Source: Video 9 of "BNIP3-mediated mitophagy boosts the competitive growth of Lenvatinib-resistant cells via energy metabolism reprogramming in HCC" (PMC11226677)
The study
The authors grow lenvatinib-resistant and lenvatinib-sensitive human liver cancer cells, alone or mixed, and ask whether the two populations influence each other's growth and survival, and what part energy metabolism plays.

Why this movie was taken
It is the control coculture, containing no resistant cells. Parental Huh7 (unlabelled) and Huh7m (Huh7 stably expressing mCherry) were seeded together at a 1:1 ratio, with no drug mentioned. Companion movies show each cell type alone and resistant Huh7R mixed with Huh7m. Red is mCherry and marks Huh7m cells; cells without red are parental Huh7. The grey image appears to be transmitted light (not stated). Single panel, 10X objective, high content imaging system. Filming began after cell attachment and ran for 48 h, with an image every 30 min; the file has more frames than that implies, so playback frames are not one per time point. No clock, label or scale bar is visible in the two frames seen.

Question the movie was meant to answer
How do the number and appearance of red and unlabelled cells change over 48 h when the two are grown together?

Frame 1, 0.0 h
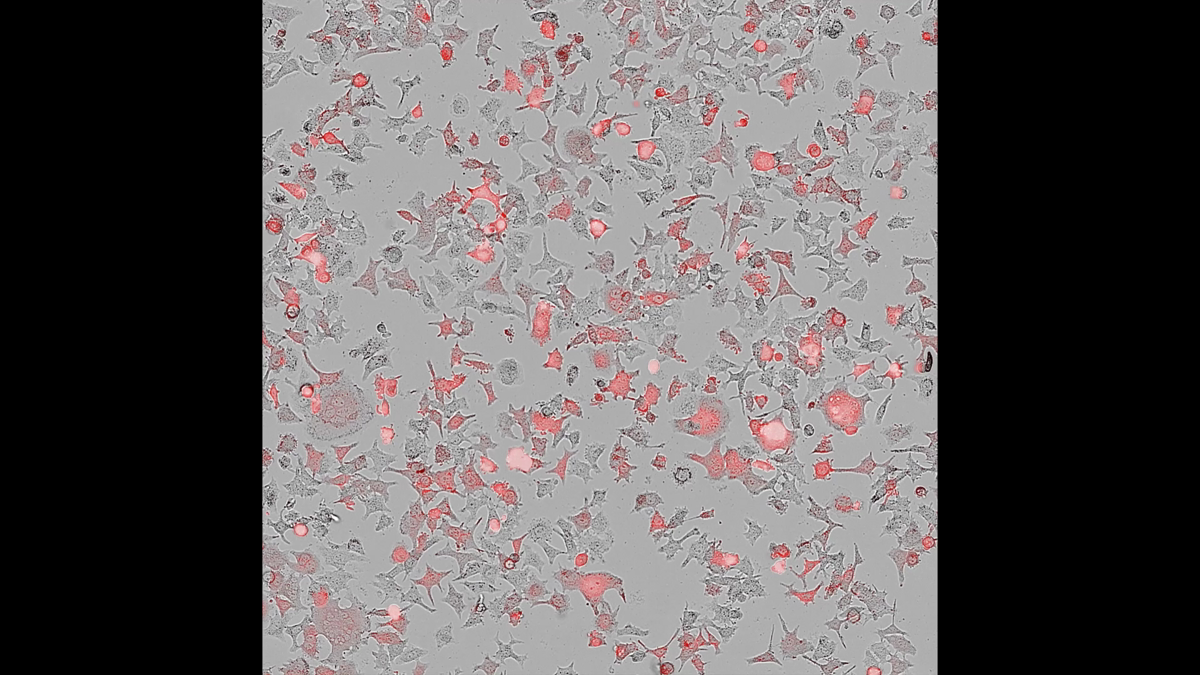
Two versions of the same liver cancer line share one dish here: parental Huh7 and Huh7m, which differ mainly in that Huh7m carries mCherry. Huh7 cells grow attached, spread by actin-driven protrusions, round up to divide and normally join into epithelial-like islands. They draw glucose and other nutrients from common medium and release lactate and signals into it, so neighbours can affect each other without touching. With no resistant cells present, this culture tests whether mixing or the label alone shifts the balance; if neither matters, both populations should expand about equally.

The cells have attached and spread but have not closed a sheet. Many are angular or star-shaped with thin processes, some already touch in loose clusters, and bare substrate remains for growth. Huh7m and unlabelled cells are well intermingled in comparable numbers. mCherry varies widely between Huh7m cells, probably from differences in expression and cell thickness, so the faintest could be mistaken for parental cells. Compact round cells, some intensely fluorescent, may be in mitosis, poorly attached or dying; one frame cannot separate these. A few very large, flat cells, some mCherry-positive, are probably polyploid or multinucleate, a common product of failed division in p53-mutant lines such as Huh7.

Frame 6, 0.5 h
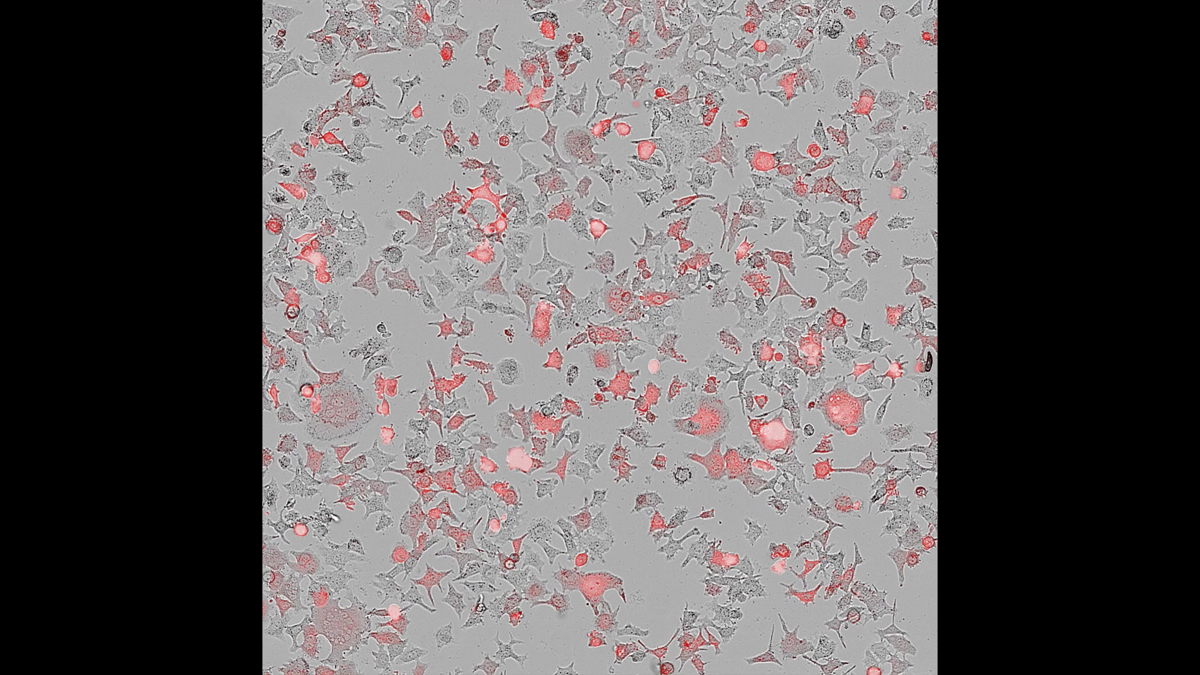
Neither population visibly changed over this interval: parental Huh7 and Huh7m keep the same positions, outlines and mCherry levels, down to the tips of their thin processes. Living, spread cells would be expected to shift their protrusions at least slightly in half an hour, so this exactness probably means that the first 30-min time point is still being shown, rather than that the cells are quiescent.

The stillness therefore says nothing about motility, division or survival. In particular, the compact round cells cannot yet be sorted into mitotic, loosely attached or dying. Mitotic cells should split and respread within an hour or two, whereas dying cells would be expected to bleb, shrink or detach.

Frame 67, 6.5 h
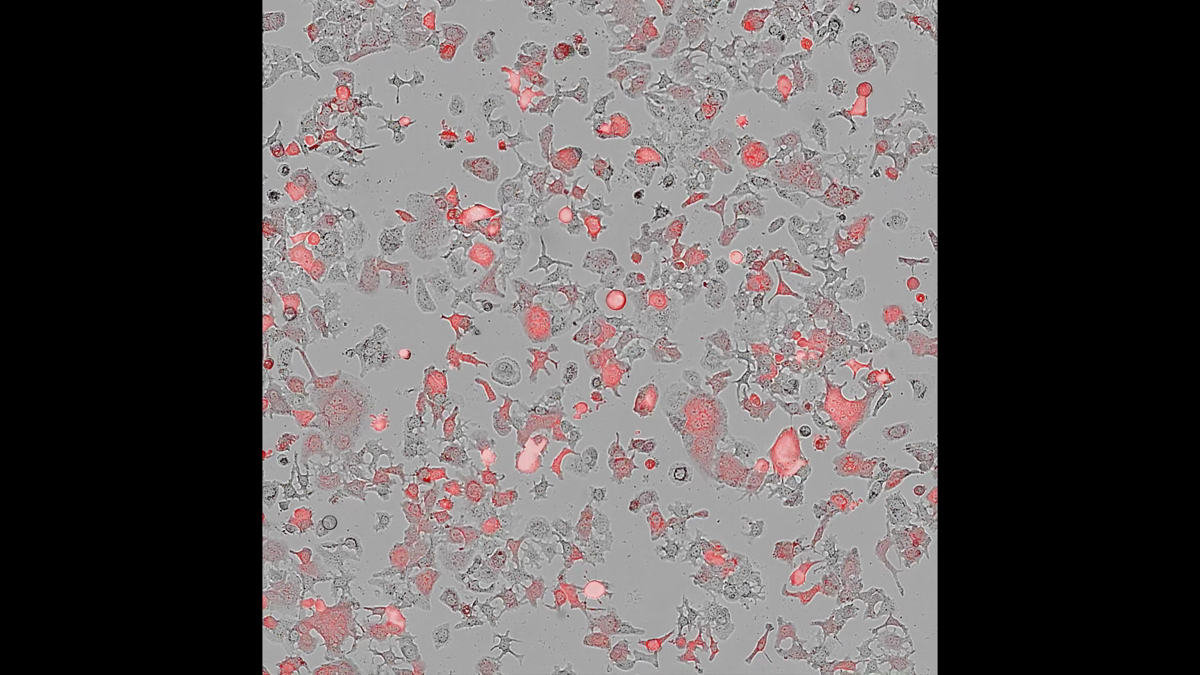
Both populations remodel their margins fastest in the first hour and then gather into mixed islands. Many parental Huh7 and Huh7m cells exchange star-like outlines for smoother, rounder margins, as expected when processes retract and Rac- and Arp2/3-driven lamellipodia fill in between them. mCherry-covered area stays at about 22% of the field, so this is a change of shape rather than net spreading; a softer focus at the same time makes margins look smoother still. Recovery from handling or cooling before filming would explain it. Rearrangement then slows as neighbours cluster, probably held by cadherin junctions; one giant Huh7m cell joins adjacent cells in a curved island. Labelled and unlabelled cells touch without obvious sorting, and neither is clearly gaining.

In the last hour, two large, flat Huh7m cells round up, one of them apparently multinucleate. Mitotic entry of polyploid cells is plausible, but so is detachment before death. An unlabelled sphere that has neither divided nor respread for six hours is unlikely to be in normal mitosis. A few Huh7m cells have lobed, bleb-like outlines, suggesting low-level death even without drug.

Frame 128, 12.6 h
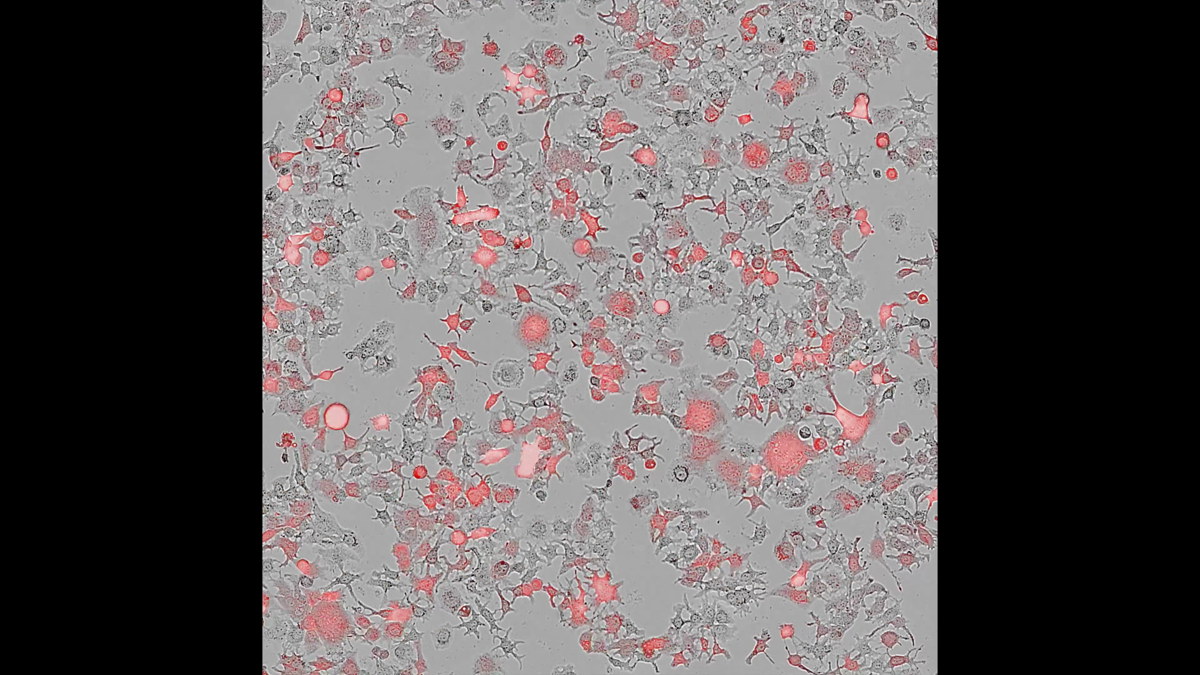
Both populations now appear to be proliferating: parental Huh7 and Huh7m are more numerous and their islands denser, with many smaller cells, although bare substrate remains. The two large Huh7m cells that had rounded up favour mitosis over death. One loses its sphere within an hour and becomes a lobed, respreading group, perhaps with more than two daughters; extra centrosomes in a polyploid cell could do this. The other sphere also resolves by 8.5 h. A giant Huh7m cell at the left edge stays flat until 11.6 h, then balls up within an hour; its stronger mCherry probably reflects thickness, and its fate is open.

The broad outlines seen earlier have largely given way to star shapes again, in labelled and unlabelled cells alike, so the smooth margins were transient. Postmitotic respreading or actomyosin contraction could contribute. A large unlabelled sphere toward the lower left, round since at least 5.5 h, flattens by 8 h into one broad, granular cell without a visible split, so some unlabelled cells also seem to leave a long rounded state undivided; other unlabelled spheres persist. Neither population is clearly gaining.

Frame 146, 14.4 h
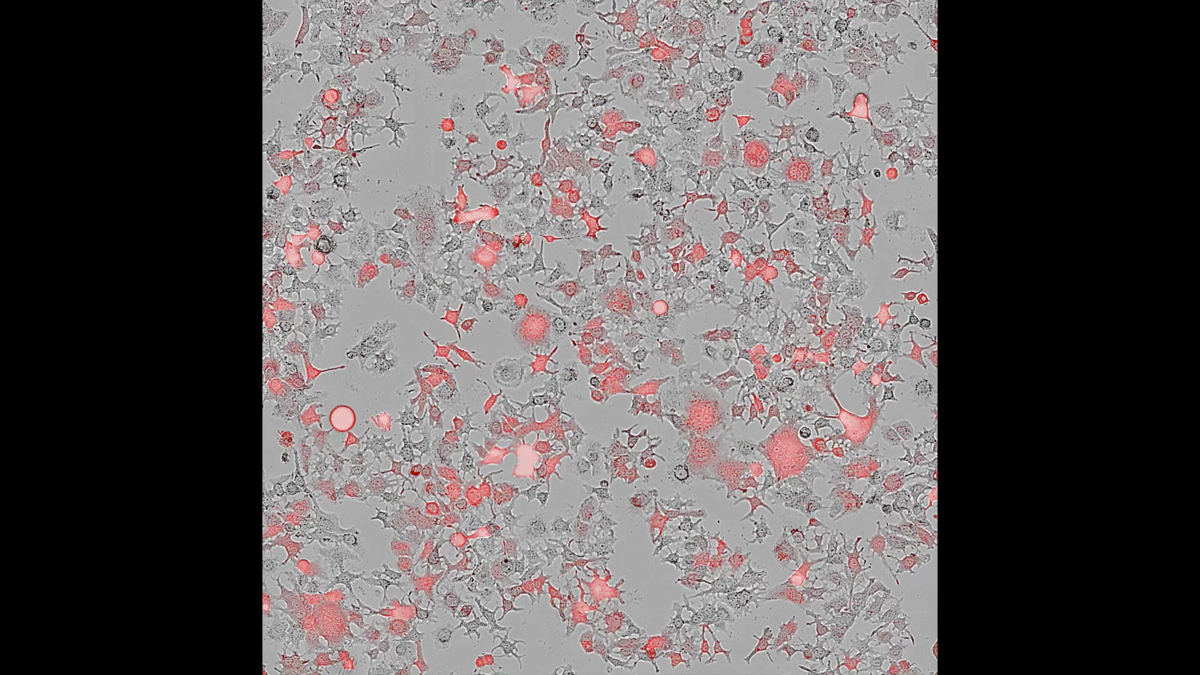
Both parental Huh7 and Huh7m appear to be cycling, with individual cells rounding while others respread. A spindle-shaped Huh7m cell beside a large flat one balls up by 13.2 h and is still round at 14.4 h, and another Huh7m cell rounds by 13.5 h. Two unlabelled cells in the upper part of the field become compact spheres by about 14.1 h. Such rapid rounding fits mitotic entry, when adhesions loosen and cortical tension rises. A small, strongly fluorescent Huh7m sphere becomes a touching pair by 13.2 h, probably by cytokinesis, and several rounded Huh7m cells flatten.

The giant Huh7m cell near the left edge stays spherical and undivided throughout. Prolonged mitosis while a polyploid cell attaches many chromosomes is plausible, but arrest or failing adhesion becomes likelier. A small, ragged Huh7m cell beside it may be dying. The dark unlabelled sphere that appears abruptly among Huh7m cells by 13.5 h may have drifted in, so it is weak evidence of local rounding. Neither population clearly gains.

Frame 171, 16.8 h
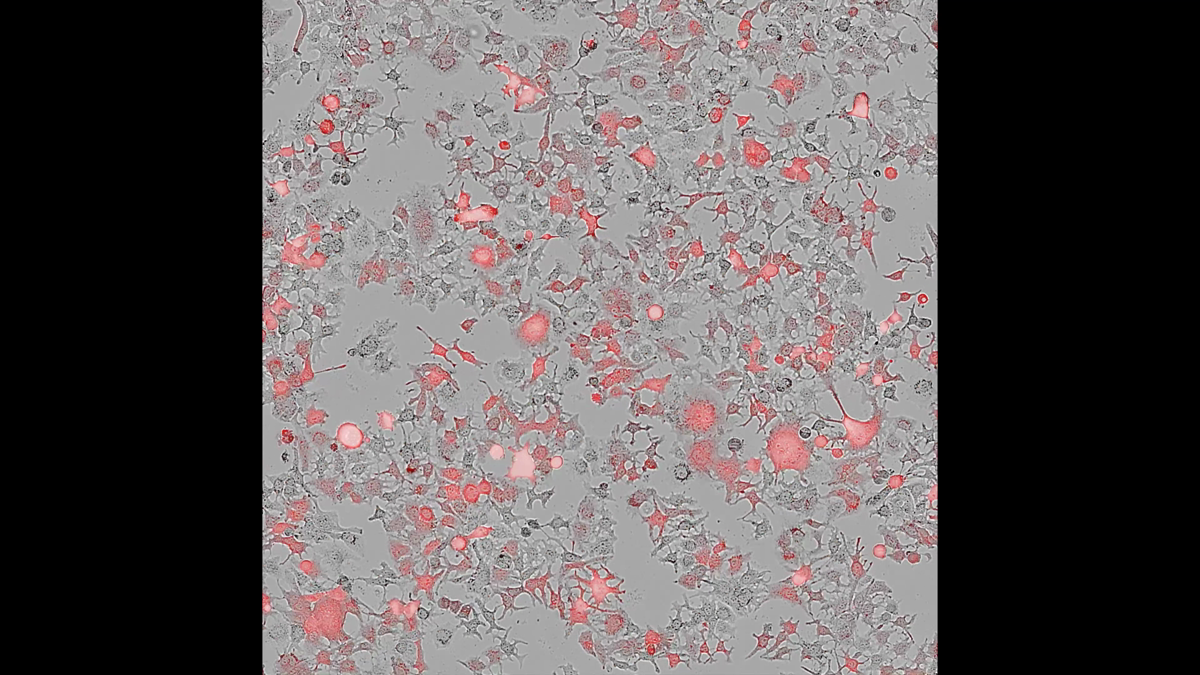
Parental Huh7 and Huh7m are both completing divisions, so neither mixing nor the label stops proliferation. One Huh7m cell at the edge of the central gap rounds by 15.1 h, is pinched into a pair by 15.6 h and has flattened daughters by 16.0 h, fitting an ordinary mitosis of about an hour. Two other Huh7m cells are spheres at 16.0 h and pairs by 16.8 h, as is an unlabelled cell near the upper left. A large Huh7m cell at the upper right balls up, then respreads as a lobed group, another possible polyploid division.

Losses accompany this. A star-shaped Huh7m cell rounds in open space by 15.0 h, looks two-lobed half an hour later and is gone by 16.0 h; it probably detached while dividing, when adhesion is weakest, although blebbing before death is possible. The small cell beside the giant sphere shrinks to a dark remnant, probably dying. The giant itself, round for over four hours, now looks more arrested than dividing. The dark sphere I suspected had drifted in flattens or disappears by about 15.1 h, so local mitosis remains possible. Neither population clearly gains.

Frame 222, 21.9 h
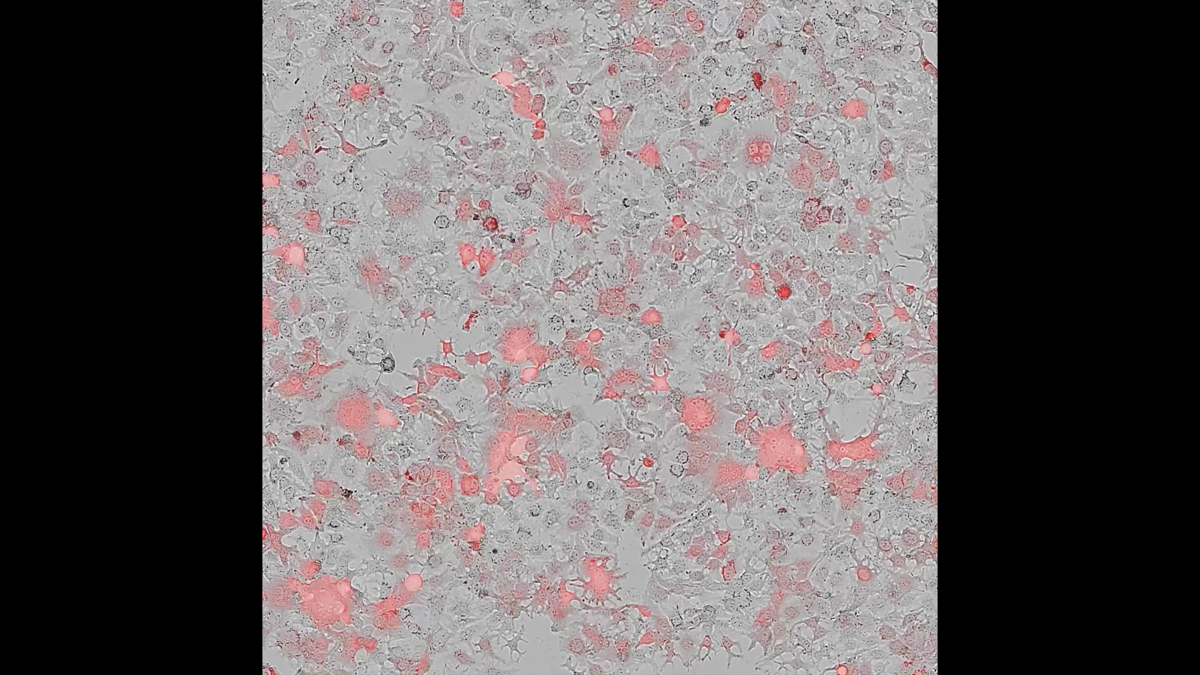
Parental Huh7 and Huh7m appear flattened together across the whole culture in a single half-hour step, 21.5 to 22.0 h. Star-shaped cells become broad, thin lamellae that fill much of the bare substrate. The mCherry pattern alters in this one step as much as it had over the previous 8 to 12 h, and companion dishes of Huh7 alone, Huh7m alone, Huh7R alone and Huh7R with Huh7m all jump at the same step, with a change in background brightness. A cue shared by the plate is therefore likelier than contact between the two populations: probably handling or fresh medium, perhaps with hours left unrecorded. Lamellipodial growth or relaxed contraction could flatten the cells, but cells may also have been gained unseen. In thinner Huh7m cells the label looks paler, so weaker mCherry need not mean they are being lost.

Before the step, the giant Huh7m sphere proves viable: it respreads from about 19.4 h without visible division, so mitotic slippage or failed cytokinesis is plausible after about seven hours of rounding. A large central Huh7m cell balls up by 19.4 h and is lobed by 20.2 h, perhaps another polyploid division. A few small, dark, intensely fluorescent bodies are probably dying Huh7m cells. Neither population clearly gains.

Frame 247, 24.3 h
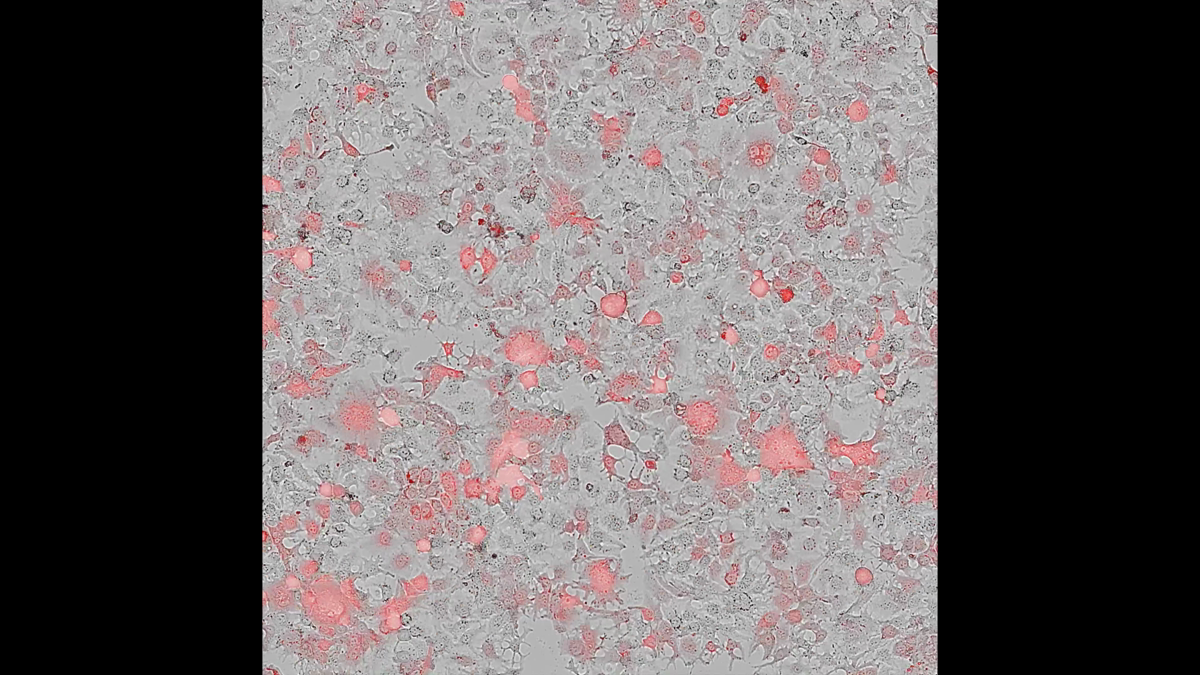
Parental Huh7 and Huh7m keep dividing, and most cells hold the broad lamellae gained at 21–22 h, so that spreading did not displace mitosis. In the left-hand gap, a dark unlabelled sphere becomes two stacked bodies by 23.2 h that remain paired at 24.3 h, fitting cytokinesis with slow respreading. This shows that such dark spheres can be local mitoses, not just drifting or dying cells. A Huh7m sphere at the lower left is a pair by 22.7 h and has flattened by 24.3 h; another splits between 24.0 and 24.3 h.

Large Huh7m cells are rounding again: a flat, granular cell near the centre balls up by 24.0 h, plausibly in polyploid mitosis, though its fate is open. At the upper right, a giant Huh7m cell with several visible nuclei remains spread, supporting failed cytokinesis as a source of giants.

A ragged Huh7m fragment in the left gap disperses and a dark Huh7m body breaks into pieces, probably low-level death. Neither population clearly gains.

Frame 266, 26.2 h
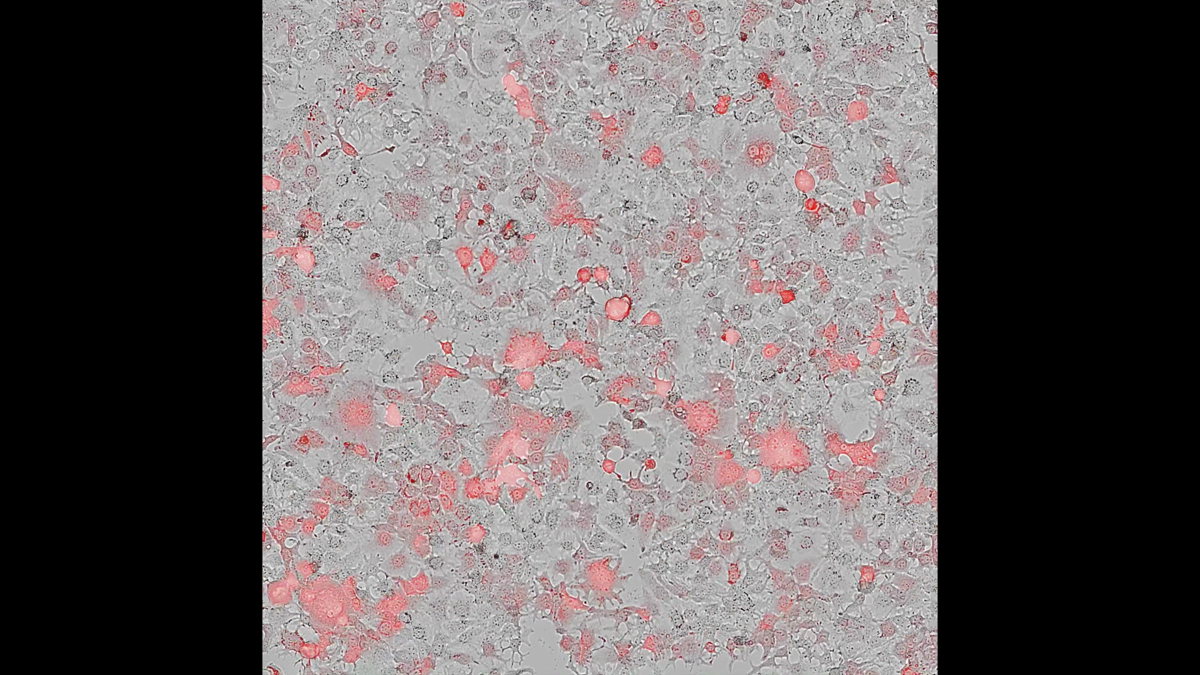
Huh7m cells are still dividing on an ordinary schedule in the mixed culture. Beside the large central sphere, one rounds by 25.3 h, held by thin retraction fibres, and is a touching pair by 25.9 h, as expected when an actomyosin ring completes cleavage. Farther right, another sphere becomes lobed by 24.9 h and then a flattened row, probably daughters respreading. At the upper right, a flat Huh7m cell rounds into a smooth oval by 25.3 h but has not divided.

The large central cell stays spherical and undivided after more than two hours, so delayed polyploid mitosis remains plausible, as does arrest.

In the central gap, an angular Huh7m cell pulls in by 24.9 h, with a small spindle-shaped body beside it. A dark sphere on thin fibres follows by 25.3 h, then an irregular body with little mCherry. Lysis with leakage of mCherry is plausible, but movement or replacement by another cell cannot be excluded. Unlabelled divisions are harder to follow, so these examples do not show Huh7m gaining.

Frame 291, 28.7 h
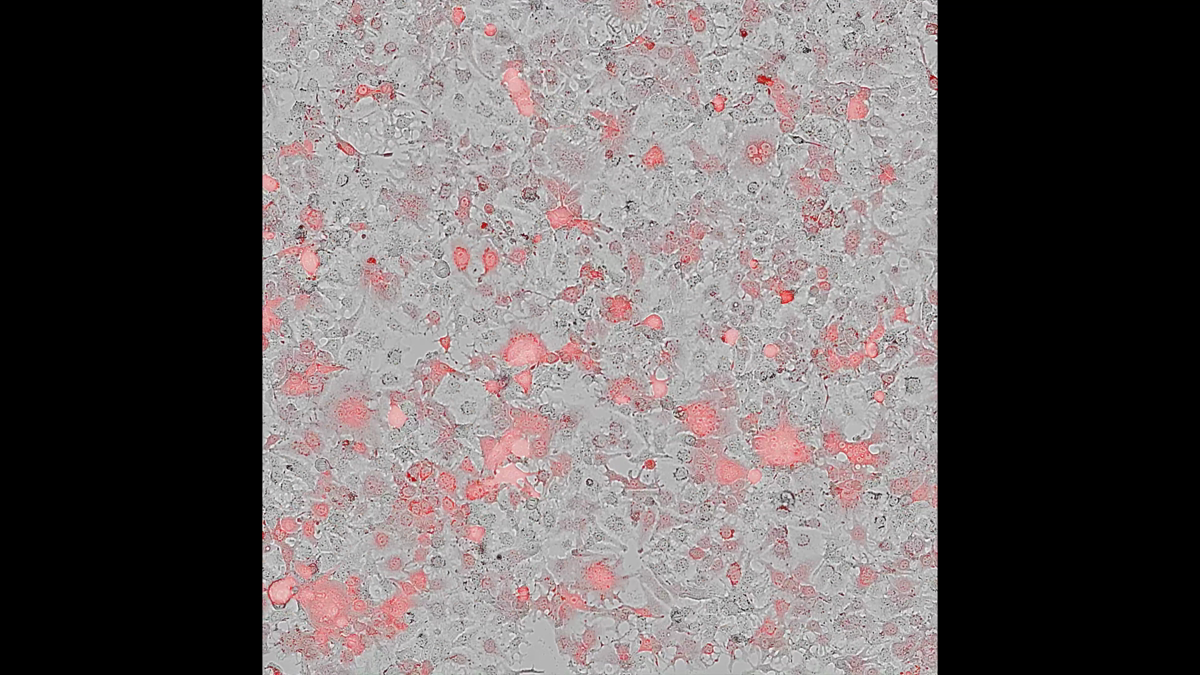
The large Huh7m cell beside the mitotic pair finally leaves its rounded state, which makes delayed polyploid mitosis likelier than permanent arrest. It stays spherical through 27.0 h, bulges into several lobes at 27.5 h and then flattens into one scalloped mass. More than three hours of rounding fits a spindle checkpoint held active by many unattached chromosomes. No separate daughters are visible, so incomplete cytokinesis or slippage could be making another giant; tightly packed daughters remain possible.

Ordinary-sized Huh7m cells finish faster: the neighbouring pair flattens, and a sphere in the central gap splits by 26.6 h and loses its rounded daughters by 27.0 h, probably through respreading. The upper-right oval also flattens, probably into more than one cell. New rounding continues, including a large Huh7m cell at the lower left.

A dark Huh7m body breaks up in the upper left, probably dying. Most cells keep their broad lamellae, and neither population clearly gains.

